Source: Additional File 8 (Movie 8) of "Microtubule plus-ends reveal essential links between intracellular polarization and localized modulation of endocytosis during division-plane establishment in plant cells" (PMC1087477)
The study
The authors use live confocal imaging of cultured tobacco BY-2 cells carrying fluorescent microtubule markers to ask how microtubules behave in the cell interior and at the cortex around division, and how this relates to organelles, endocytosis and the choice of division plane.

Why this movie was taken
It is a close-up of one cell in preprophase, before mitosis, when plants form a cortical microtubule band called the preprophase band (PPB). It covers endoplasmic microtubules running between the nuclear envelope and the PPB. GFP-AtEB1 (green) marks growing microtubule plus ends. FM4-64 (red) is a membrane dye, used here to follow endocytic vesicles. The same region is shown three times side by side: green alone, red alone, and merge. No drug treatment is mentioned for this movie. It covers 18 min of real time, played 120 times faster (about 6 s per frame, calculated from the frame count). No clock or scale bar is visible in the frames supplied.

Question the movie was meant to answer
How are growing microtubule plus ends and FM4-64-labelled material distributed relative to each other and to the cell cortex during preprophase, and does this change over time?

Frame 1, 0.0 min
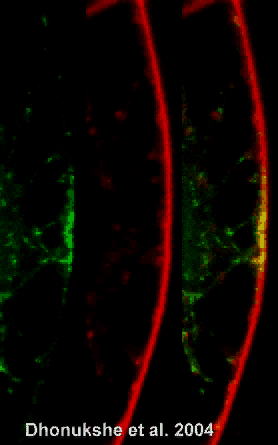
This tobacco BY-2 cell is preparing to divide, and its microtubules are marking the cortical zone where the new cell wall will later join the mother wall. In vacuolated plant cells, strands of cytoplasm suspend the nucleus across the vacuole, carrying microtubules and actin between nuclear envelope and cortex. GFP-AtEB1 binds growing microtubule plus ends, so it reports where microtubules are polymerising. FM4-64 inserts into the plasma membrane and enters the cell by endocytosis, so internal spots are probably endosomes. The movie asks whether plus ends and this internalised membrane gather at the same cortical site.

The PPB is already present: EB1 is concentrated along one stretch of cortex facing the nucleus and is sparse elsewhere along the membrane. The optical section probably cuts across the band, so many plus ends crowd into this stretch. EB1 spots also line strands linking the band to the nuclear region, where a faint diffuse signal probably marks the nucleus; one still cannot show their direction of growth. FM4-64 labels the whole plasma membrane, with weaker spots around the nucleus and small accumulations just inside the membrane, some where strands meet the cortex. The overlap at the band shows plus ends close to the membrane, not yet an enrichment of endocytic vesicles there.

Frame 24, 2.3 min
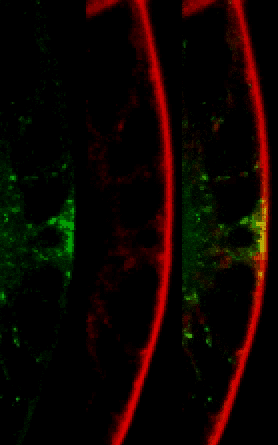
The growing microtubule ends keep turning over while the band they feed stays in place. EB1 spots along the strands and around the nucleus are rearranged within seconds, yet the same cortical stretch remains rich in plus ends, so the PPB is probably maintained by continual new growth rather than by static microtubules. The spots in the central strands shift on average toward the cortex, more clearly in the upper strand, so growth has a net direction from nucleus to band. Past the band's lower edge, spots instead travel along the cortex away from it, so some microtubules grow outward from the dense zone.

The lower oblique strand loses its clear line of EB1, while the two central strands, separated by a small pocket of vacuole, persist and meet the cortex in a broader, EB1-rich foot. The dense cortical zone becomes about a fifth shorter, mainly at its lower edge. That would fit PPB narrowing, but so short an interval cannot show a trend.

FM4-64 spots become more numerous around the nucleus and in the bridge, consistent with continuing endocytic uptake. Just inside the membrane, FM4-64 more than doubles at the upper strand's foot; EB1 there rises as much, so thicker cytoplasm could explain both. The spots lie among EB1 spots but mostly do not coincide with them.

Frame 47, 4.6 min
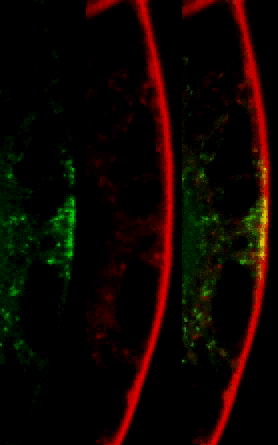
The cell keeps growing microtubules into the band while the cytoplasm linking nucleus and cortex is remodelled. EB1 stays dense along the same cortical stretch, with a sparser patch now flanking it, so the earlier shortening does not continue as steady narrowing. The vacuolar pocket between the two central strands remains open until about 3.5 min, then shrinks as EB1-bearing cytoplasm fills the bridge, but it does not close. Strands of this kind are known to be reshaped largely by actin and streaming, so microtubules may be following this change rather than driving it.

EB1 spots also line up again on oblique strands, and around 3.8 to 4.2 min a lower one reaches toward cortex outside the dense zone. The loss I noted there was therefore temporary, and growth is not confined to the central bridge.

The membrane at the band shows no clear FM4-64 enrichment, but the cytoplasm just inside it does: FM4-64 stays several times stronger at the feet of the two central strands than along the vacuole-lined cortex just below the band. Other strand feet also carry some, so this accumulation follows cytoplasm reaching the cortex, and local endocytosis at the band remains a guess.

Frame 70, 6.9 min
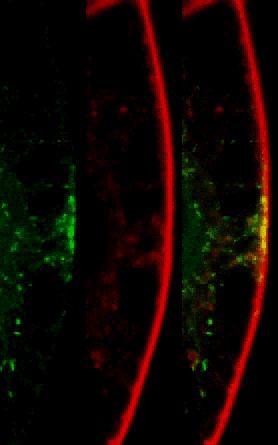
The preprophase cell keeps its plus ends concentrated at the same cortical stretch, while internalised membrane becomes more evident in one of the strands leading there. From about 5 min, FM4-64 spots gather along the lower strand of the central bridge, and by 6.9 min they form a nearly continuous streak reaching the cortex near the band's lower edge. EB1 spots lie among and beside them, so endosomes and growing microtubules share a route right up to the band. This strengthens the case for local gathering of endocytic material, but cytoplasm thickening or moving into focus could look similar, and the direction of vesicle movement is unresolved.

Microtubules also grow away from the band. Between about 5.6 and 6.5 min, successive EB1 comets below the band's lower edge glide along the cortex away from it, each followed over several frames. They could be microtubules that reached the band and turned along the cortex, or cortical microtubules that persist outside it. The oblique strands lose their clear EB1 lines again, while EB1 spots appear at about 6.1 to 6.9 min on a thin strand crossing the vacuole above the bridge. The band shows no steady narrowing.

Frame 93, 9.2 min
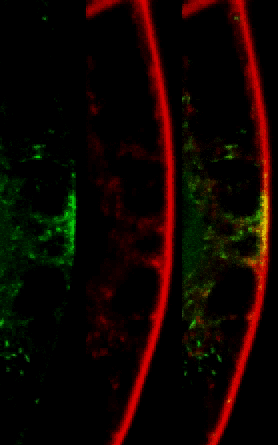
The cytoplasmic bridge between nucleus and band thins again into two well-separated strands, and both keep carrying growing microtubules and internalised membrane to the preprophase cortex. The vacuolar pocket between them, which had narrowed without closing, enlarges from about 7 min and is nearly twice as large by 8.0 min. EB1 spots outline it and line both strands through 9.2 min. Microtubule growth thus follows the remodelled cytoplasm while the EB1-dense cortical stretch stays put, with no convincing narrowing.

The nearly continuous FM4-64 streak in the lower strand breaks up at about 7.2 min, but signal persists where that strand meets the cortex and strengthens from about 8.4 min into a wedge against the membrane by 9.2 min; the upper strand and its foot stay labelled too. This favours lasting accumulation at the band, though cytoplasm collecting at a strand's foot could produce it. A smaller FM4-64 swelling also appears from about 8.4 min on the cortex beyond the band, so such accumulations are not exclusive to it.

Many short EB1 comets also occupy the cytoplasm farther along the nucleus's flank, showing vigorous growth away from the bridge.

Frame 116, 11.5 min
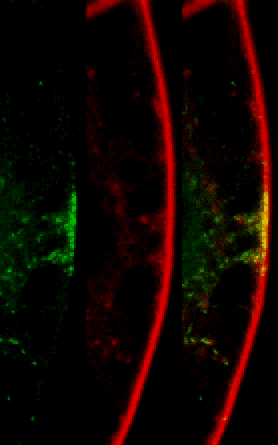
The cell holds both its division-site cortex and the internalised membrane beneath it while the bridge stays divided. EB1 remains dense along the same stretch and, from about 10 min, is somewhat brighter in its central part than earlier. Both strands, still parted by the vacuolar pocket, keep supplying it with cytoplasm containing growing microtubules, and EB1 spots in both strands shift on average toward the cortex. By 11.5 min EB1 is especially dense at the foot of the lower strand, so growth there has increased or more plus ends have entered the focal plane.

FM4-64 dips briefly at the lower strand's foot after 9.2 min, then recovers and is as strong at 11.5 min as in the earlier wedge, now reaching farther along the strand as EB1 strengthens beside it. A distinct FM4-64 spot, probably an endosome or cluster, lies in the upper strand. This supports lasting accumulation at the strand feet, with its amount and shape fluctuating. The swelling beyond the band has gone, and another appears on distant cortex.

Away from the bridge, the scattered comets thin out, and by 11.5 min EB1 spots line up along a thin path with FM4-64 spots beside them, suggesting a shared cytoplasmic strand not aimed at the band.

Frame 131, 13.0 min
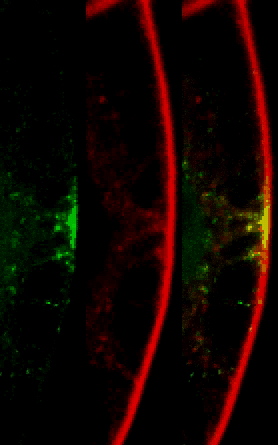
The cell is still focusing microtubule growth on the preprophase cortex while it remodels the cytoplasmic bridge again. The upper strand splits around a small vacuolar pocket at about 12.0 to 12.8 min. By 13.0 min that pocket has largely filled, leaving a broad upper route of EB1 and FM4-64 from beside the nucleus to the band, while the older pocket still separates it from the lower strand. EB1 spots in the lower strand now move clearly toward the cortex.

The FM4-64 wedge at the lower strand's foot persists throughout, supporting steady rather than repeated accumulation of endocytic material there. Beyond the band, an FM4-64 swelling persists until about 12.5 min, with EB1 comets beside it near 12.0 min, so this pairing is not unique to the band.

Growth also extends outside the dense zone. From about 12.0 min a beaded row of EB1 appears along the cortex past the band's lower edge, and its spots move away from the band. On a thin strand crossing the vacuole below the bridge, one EB1 comet travels outward from about 12.6 to 13.0 min, reaching close to the cortex. This is direct evidence of cortex-directed microtubule growth outside the band.

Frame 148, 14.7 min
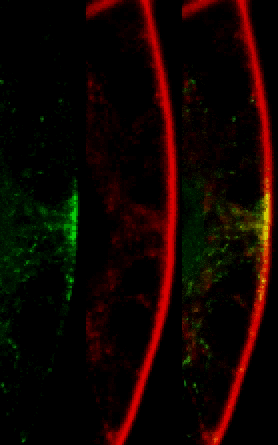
The cell merges its cytoplasmic bridge into one broad route while continuing to grow microtubules toward and beyond the preprophase band. The vacuolar pocket between the strands shrinks from about 13.5 min to scattered small gaps by 14.4 min, and fine EB1 comets spread through the bridge and along the nuclear flank. The thick EB1 foot seen at 13.0 min has thinned, so that increase was temporary. The beaded row of EB1 along the cortex past the band's lower edge becomes denser, and its spots keep moving away from the band.

FM4-64 weakens by about a third at the lower strand's foot near 13.6 to 14.0 min, as that strand loses its separate foot, but stays strong where the upper strand meets the cortex. Internalised membrane therefore follows the cytoplasm to its new main contact with the band.

An FM4-64 body, probably an endosome or cluster, enters the thin strand crossing the vacuole below the bridge, moves little until 14.1 min, then shifts outward within seconds and stops short of the cortex. EB1 spots line this strand at 14.1 min. This is the clearest sign yet of cortex-directed membrane movement on a microtubule-bearing route, although actin-driven streaming could carry it.

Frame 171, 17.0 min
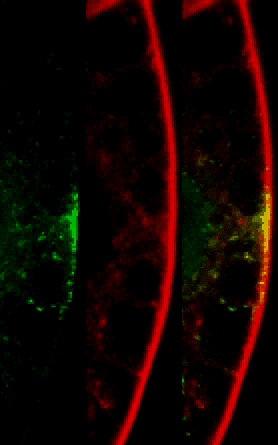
The cell is still in preprophase, with growing microtubules focused on the band while cytoplasmic strands converge there. EB1 fills the bridge and forms a broad foot at about 15.1 to 15.8 min, then draws into a shorter cone against the cortex by 17.0 min. FM4-64 fills the same cone: it strengthens at the upper foot and more than doubles where the vacuolar pocket used to reach the cortex, so internalised membrane now gathers at one central foot. An oblique strand carrying FM4-64 joins it from the nuclear side, so converging cytoplasm could account for much of this. From about 16.7 min a new vacuolar pocket opens farther from the membrane, between the cone and a thinner strand below it.

The EB1 row beyond the band's lower edge persists, extending to where the thin vacuole-crossing strand meets the cortex, while EB1 on the opposite flank becomes sparser. By 17.0 min EB1 spots line that strand too. The FM4-64 body I followed there fades by about 15.0 min without visibly reaching the cortex; the small swelling at the strand's foot from 16.6 min cannot be assigned to it.

The diffuse nuclear EB1 signal remains sharply bounded and free of FM4-64, so the nuclear envelope is probably intact and mitosis has not visibly begun.

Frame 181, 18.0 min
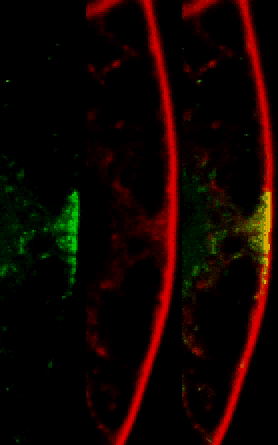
The cell ends the movie still in preprophase, with growing microtubule ends packed into a cone where the cytoplasmic bridge meets the band. EB1 fills this cone by about 17.7 min and remains dense through 18.0 min, suggesting many plus ends growing in or arriving there. FM4-64 forms a matching wedge and reaches its strongest level at this foot, although cytoplasm thickening there would raise both signals. The vacuolar pocket already open in the bridge persists, dividing it into strands lined with EB1.

Growth beyond the band is less persistent: EB1 largely leaves the thin vacuole-crossing strand by 17.2 min, and the strand itself is lost from view by 18.0 min, through retraction or a focal shift. The cortical EB1 row past the band's lower edge shortens. On the opposite side the sparse flanking EB1 has almost gone, so the band ends abruptly there, but the dense zone itself shows no convincing narrowing. Over 18 minutes, the plus-end-rich cortical site has lasted, and FM4-64 has stayed gathered beneath it, shifting from two strand feet to one without being exclusive to the band.

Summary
This BY-2 cell kept its preprophase cortex rich in growing microtubule ends for 18 min while the cytoplasm connecting it to the nucleus was repeatedly remodelled. GFP-AtEB1 marked one cortical stretch throughout, even though individual spots changed within seconds. The band was therefore probably maintained by continual microtubule growth.

Strands lined with EB1 and FM4-64 spots joined the nuclear region to this stretch. EB1 in these strands moved on average toward the cortex, most clearly at 11.5 to 14.7 min, while comets on the cortex outside the band moved away from it. A vacuolar pocket divided the bridge from the start, narrowed around 5 min, enlarged by 8 min and broke into small gaps between 13.5 and 14.4 min; a new one opened from about 16.7 min. FM4-64-labelled material, probably endosomes, lay just inside the membrane at both strand feet until about 13.5 min. It then weakened at the lower foot and strengthened at the upper one, ending as a single wedge matching a cone of EB1. The dense band showed no net narrowing, and the nucleus showed no sign of mitosis.

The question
The movie answers this partly. Plus ends were most concentrated at the band cortex and were also scattered through the strands and around the nucleus (0.0, 4.6, 11.5 min). Internal FM4-64 shared these regions, but its spots mostly lay among EB1 spots without coinciding. Overlap at the cortex itself partly reflects the labelled plasma membrane, which was not clearly brighter at the band.

Over time, both EB1 and internal FM4-64 persisted at the band. FM4-64 just inside the membrane rose more than fourfold at the upper strand's foot, mostly in the first 4 min and again after 15 min. The early rise matched a rise in EB1, so thicker cytoplasm may explain it; the later one exceeded it. FM4-64 also gathered at other strand feet along the cortex. FM4-64 in the bridge showed no consistent net direction, and one cell in one optical plane cannot show vesicle transport along microtubules or local endocytosis.

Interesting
1. The bridge was reshaped several times, yet its foot stayed at the band, and FM4-64 followed the cytoplasm when two feet became one. The cortex may anchor cytoplasm that actin and the vacuole reshape. The remodelling is clear, the anchoring a guess. Test: image actin and tonoplast, then apply latrunculin B or oryzalin separately.

2. The band's two flanks diverged. Sparse EB1 on one side fell to about a quarter of its earlier level by 18.0 min, while a row of spots appeared past the other edge from 12.0 min and persisted, with comets growing outward. Band boundaries may mature independently. Confidence is good for the outward growth and low for independent maturation, since a tilted band or focal drift could look the same. Test: take z-stacks with a microtubule-lattice marker through preprophase.

3. An FM4-64 body moved outward on a strand lined with EB1 beyond the densest band, in a quick step near 14.1 to 14.2 min, and faded by about 15.0 min before visibly reaching the cortex. An EB1 comet had already grown toward the cortex on this strand at 12.6 to 13.0 min. Membrane traffic towards the cortex may therefore not be restricted to the band. Confidence is moderate for the movement, low for its mechanism. Test: track an endosome marker rapidly in 3D with actin and microtubules labelled, with and without each inhibitor.

